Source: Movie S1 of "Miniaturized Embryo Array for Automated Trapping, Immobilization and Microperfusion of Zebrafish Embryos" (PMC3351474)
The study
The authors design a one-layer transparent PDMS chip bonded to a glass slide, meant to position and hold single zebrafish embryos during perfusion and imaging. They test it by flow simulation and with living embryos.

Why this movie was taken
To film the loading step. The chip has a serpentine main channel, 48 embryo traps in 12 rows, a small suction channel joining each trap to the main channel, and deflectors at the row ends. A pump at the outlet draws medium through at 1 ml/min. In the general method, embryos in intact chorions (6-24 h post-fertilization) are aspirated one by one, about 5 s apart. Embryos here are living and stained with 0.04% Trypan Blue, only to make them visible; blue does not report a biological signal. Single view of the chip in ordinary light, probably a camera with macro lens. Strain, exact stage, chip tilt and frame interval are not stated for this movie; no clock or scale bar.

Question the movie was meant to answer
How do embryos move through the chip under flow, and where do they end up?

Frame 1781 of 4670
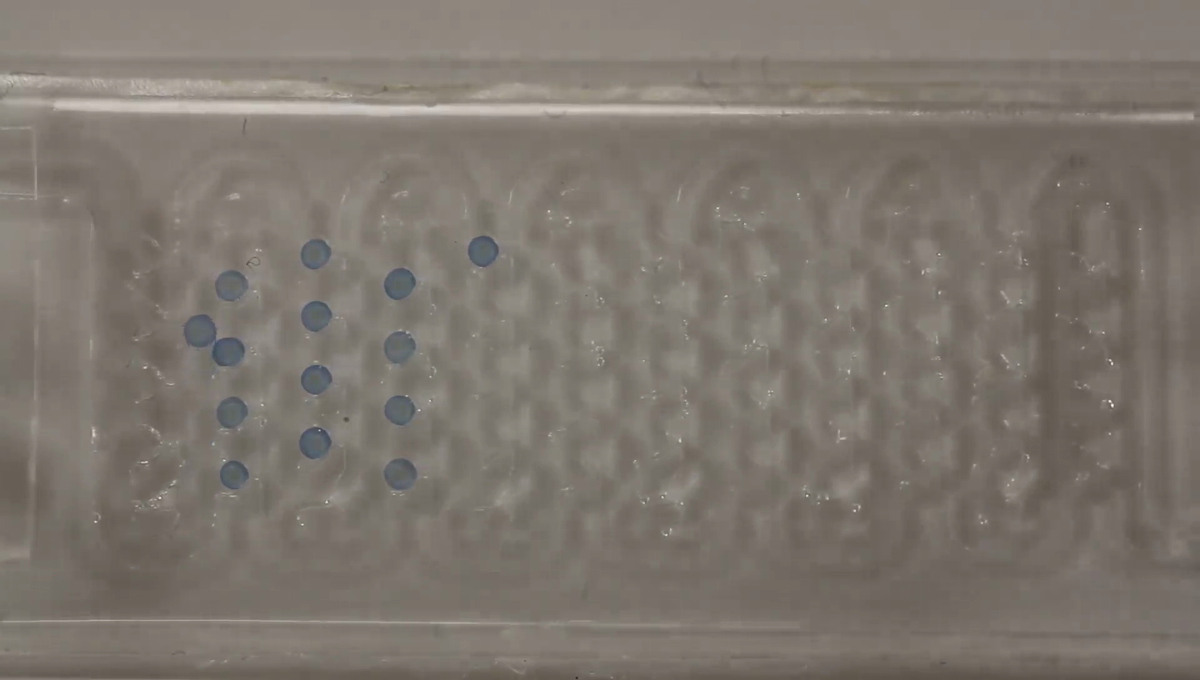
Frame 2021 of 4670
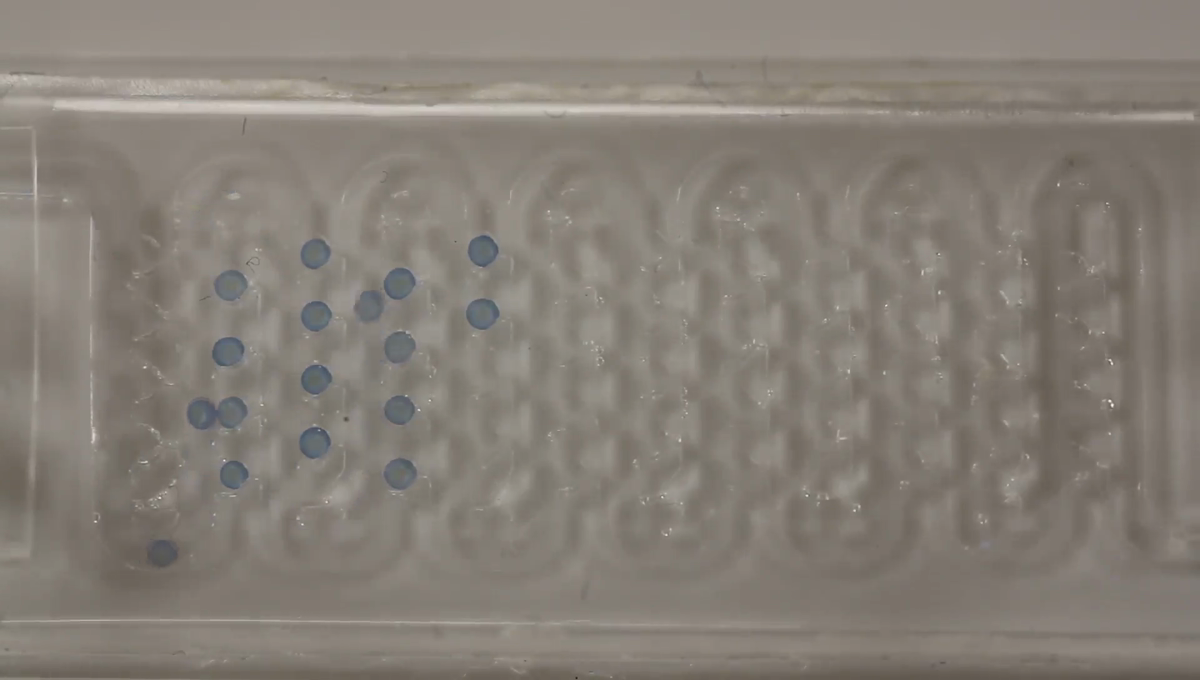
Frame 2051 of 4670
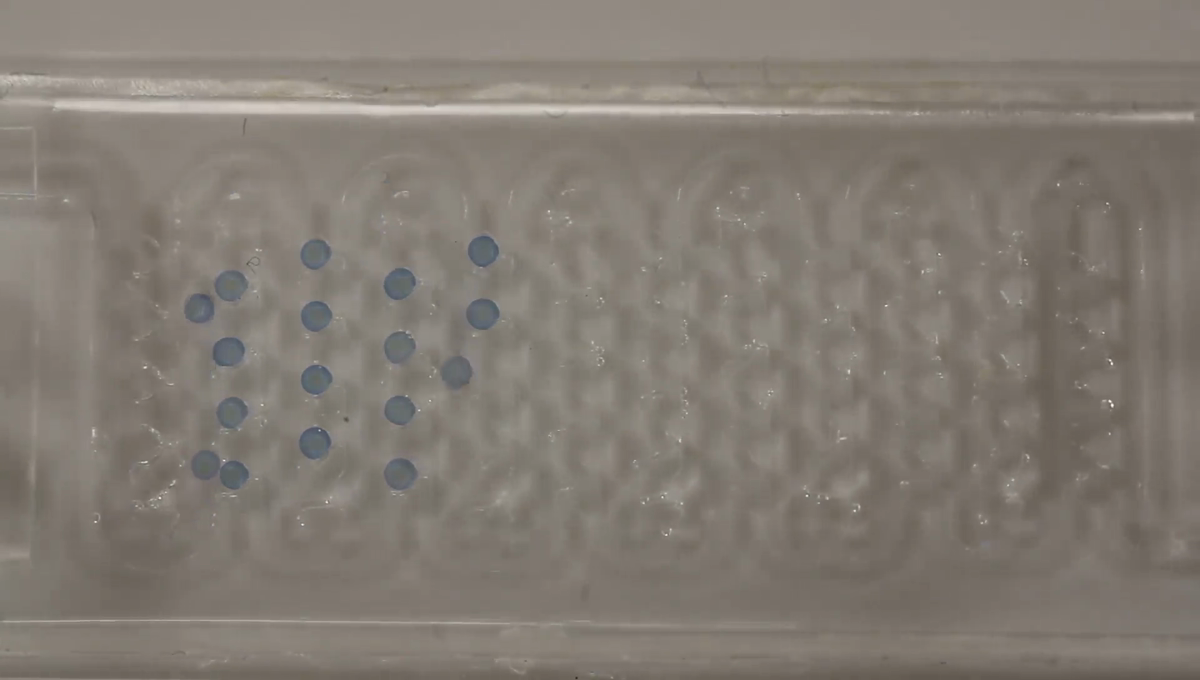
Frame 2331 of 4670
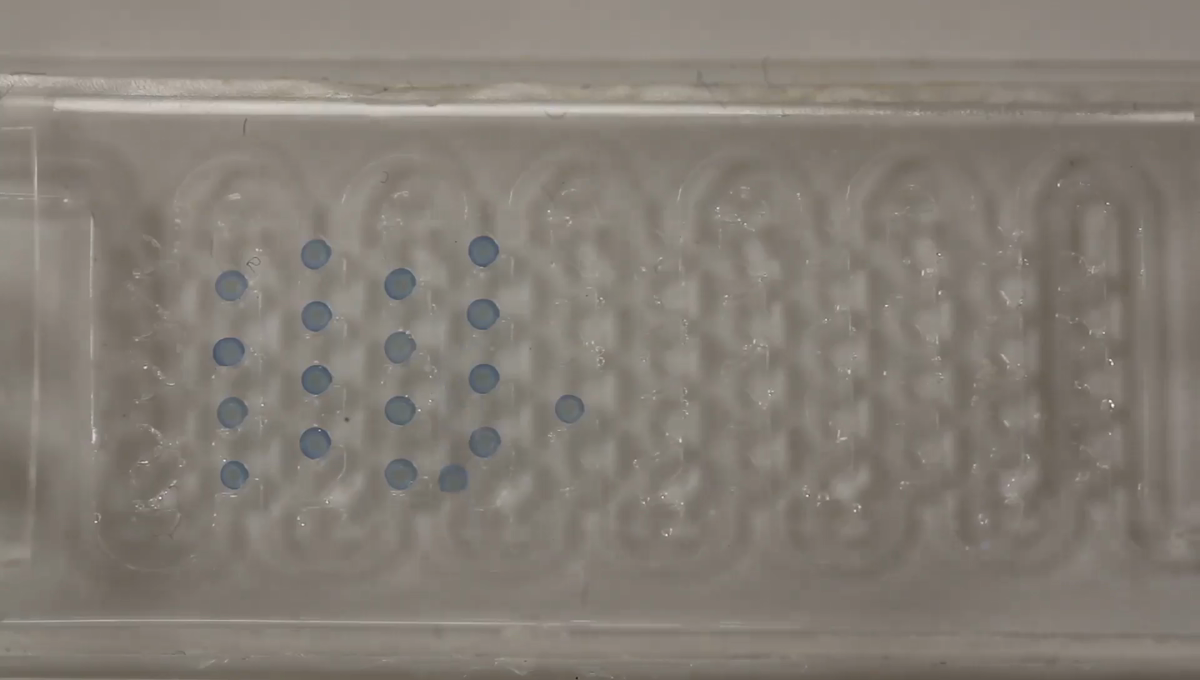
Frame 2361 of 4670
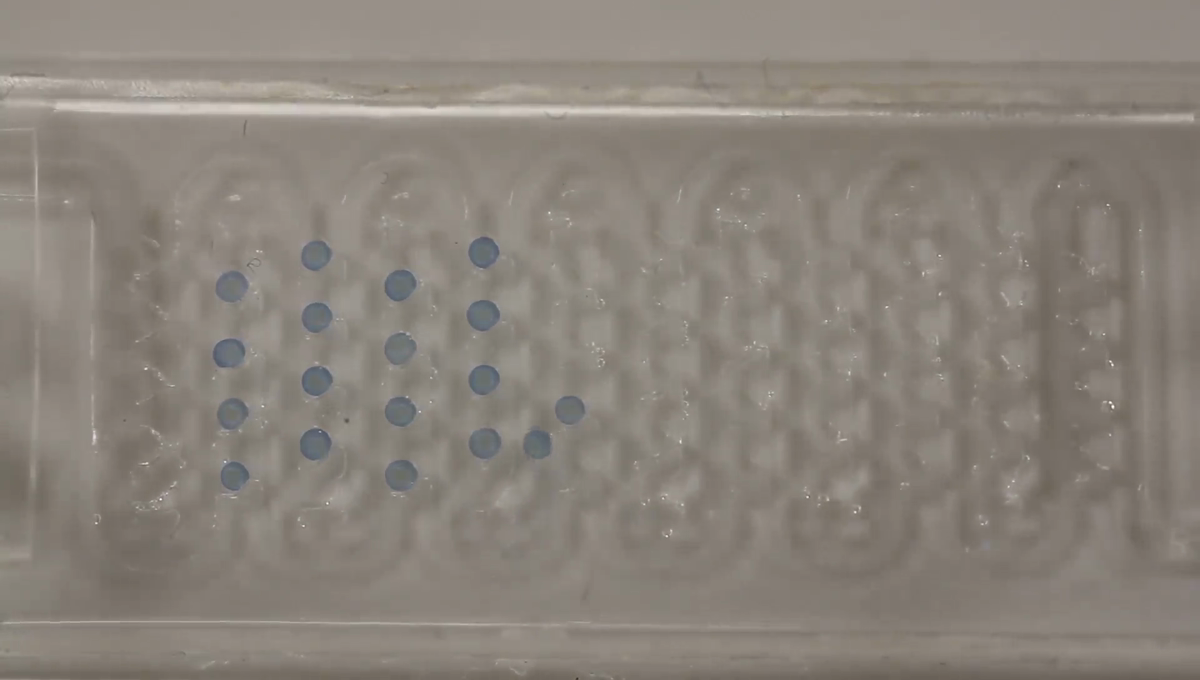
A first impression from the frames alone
Seated embryos restore main-stream speed, so transit time reads how many traps are leaking. The notes measured over 50 frames for the fifth row with three traps open and about 21 once full. The first loading row fell from a median of 66 to 46 after one entry-row trap was plugged, while full rows in between stayed near 20. A pump change cannot produce such a local shift. The rise with open traps is not even (about 21, 25, 27, then 40 and 54 frames for zero, one, two and three open), so which trap leaks may matter: an early leak slows more of the row than a last-trap leak. That positional reading is inference. It also implies that perfusion around each embryo changes as its neighbours load.

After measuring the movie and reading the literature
Filling a trap speeds up passing embryos locally
In a zebrafish embryo-trapping chip, passing embryos slow down beside traps that are still empty and, in 7 of 8 before-and-after comparisons from one movie, speed up there once another embryo plugs a trap, as expected if water takes a shortcut through empty traps.

An embryo carried along this serpentine chip does not move at one speed. It crosses rows whose traps are all filled in about 25 frames, but took 73 in the one passage measured with three empty traps beside a full upstream row. The observation is real, in one movie of one chip.

The strictest test uses the trap-free turn after each row, where an embryo has no trap mouth or seated neighbour to touch. Eight before-and-after comparisons were possible. Speed rose beyond the whole control range in 7 of 8; 123 controls, turns whose own row had no capture at that moment, never exceeded 1.07-fold. The exception is row 7, at 1.02-fold. Most comparisons rest on one or two embryos on one side. The well-sampled one is the entry row, where one embryo seats at frame 2561: 4.71 +/- 0.19 px/frame before (n=18), 5.75 +/- 0.30 after (n=19), without a trend in either period. Transit of the next row, itself full throughout, falls from 74 to 54 frames, while full rows 2 and 3 hardly change and the turn beyond the leaking stretch is unchanged. That excludes a pump, tilt or frame-rate change.

The best explanation is the plumbing. Each empty trap is a shortcut into the next segment, so less water follows the main channel between the shortcut's ends, and a seated embryo largely closes it. Water flow itself was not measured. A resistor network predicts later rows well, but a plain count of open traps does as well, so the idea that early-row leaks cost more is consistent, not established. Transit time is also a poor gauge of how many traps leak. Embryos lose time against seated neighbours, rows differ in baseline and row 6 shows no clear step at its open trap, row 7 barely responded, and a full row can be slow because the row upstream leaks. Changed perfusion around seated embryos is inference.

As biology this is ordinary, since the embryos behave as passive balls. The source paper simulates the strongest flow and drag at the first trap of each row, and shows dye passing through suction channels in an empty chip but along the serpentine in a loaded one. It also says considerable flow still passes docked embryos. Later simulations report main-channel velocity rising after capture. What I did not find in print is the measured, capture-by-capture recovery during loading: a tidy case of a known design principle.

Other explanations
1. Pump, tilt or frame-rate change: under 2%. Against: control turns stay within 0.92-1.07 at the same times (123 of 123).

2. Contact with seated embryos or sideways pull is the whole cause: about 3%. For: speed dips to 1.5 px/frame at the first seated embryo of row 1, so contact does add to transit. Against: the step appears in turns with no traps or seated embryos.

3. Fixed row differences (geometry, poor sealing): cannot make before/after steps in the same turn, but do confound comparisons across rows. Rows 6-7 are slow even upstream of their open trap, and row 6 shows no clear step at that trap, so the pooled one-trap penalty (25 to 29 frames) is partly a row effect.

4. Embryo-to-embryo size variation: about 2%. It could produce single-embryo comparisons (rows 3, 5, 8) but not the entry-row step (18 against 20 embryos).

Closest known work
Nearest: PMC4661846 (opened, passages): simulation in which main-channel velocity increases dramatically once a cell is trapped and trap-channel velocity drops; it credits the trapping concept to Tan and Takeuchi. Same mechanism; single yeast-cell model, no measured transit.

PMC9416254 (opened, passages): simulates 0, 1, 2 and 3 trapped cells in five sites; main-channel velocity increases remarkably. Same occupancy dependence; different geometry, simulated.

PMC3351474 (source, opened): same chip, empty and loaded end states and trap-position drag.

PMC6470713 (search opening only, not opened): zebrafish embryos docked by gravity in traps.

Left as new: only the measured, local, capture-by-capture speed change of passing embryos during partial loading.

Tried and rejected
First network fit was corrupted by undefined values and rerun; fitted resistances are not used because subsets disagree. Network against count model could not be separated. Pooled one-trap comparison rejected as clean evidence. A per-embryo turn measure that required too many steps failed and was replaced by crossing times. A systematic event test with time-matched controls was added on review; it exposed the row-7 near-null. Searches for a follow-up embryo chip and for occupancy-dependent velocity found nothing closer.

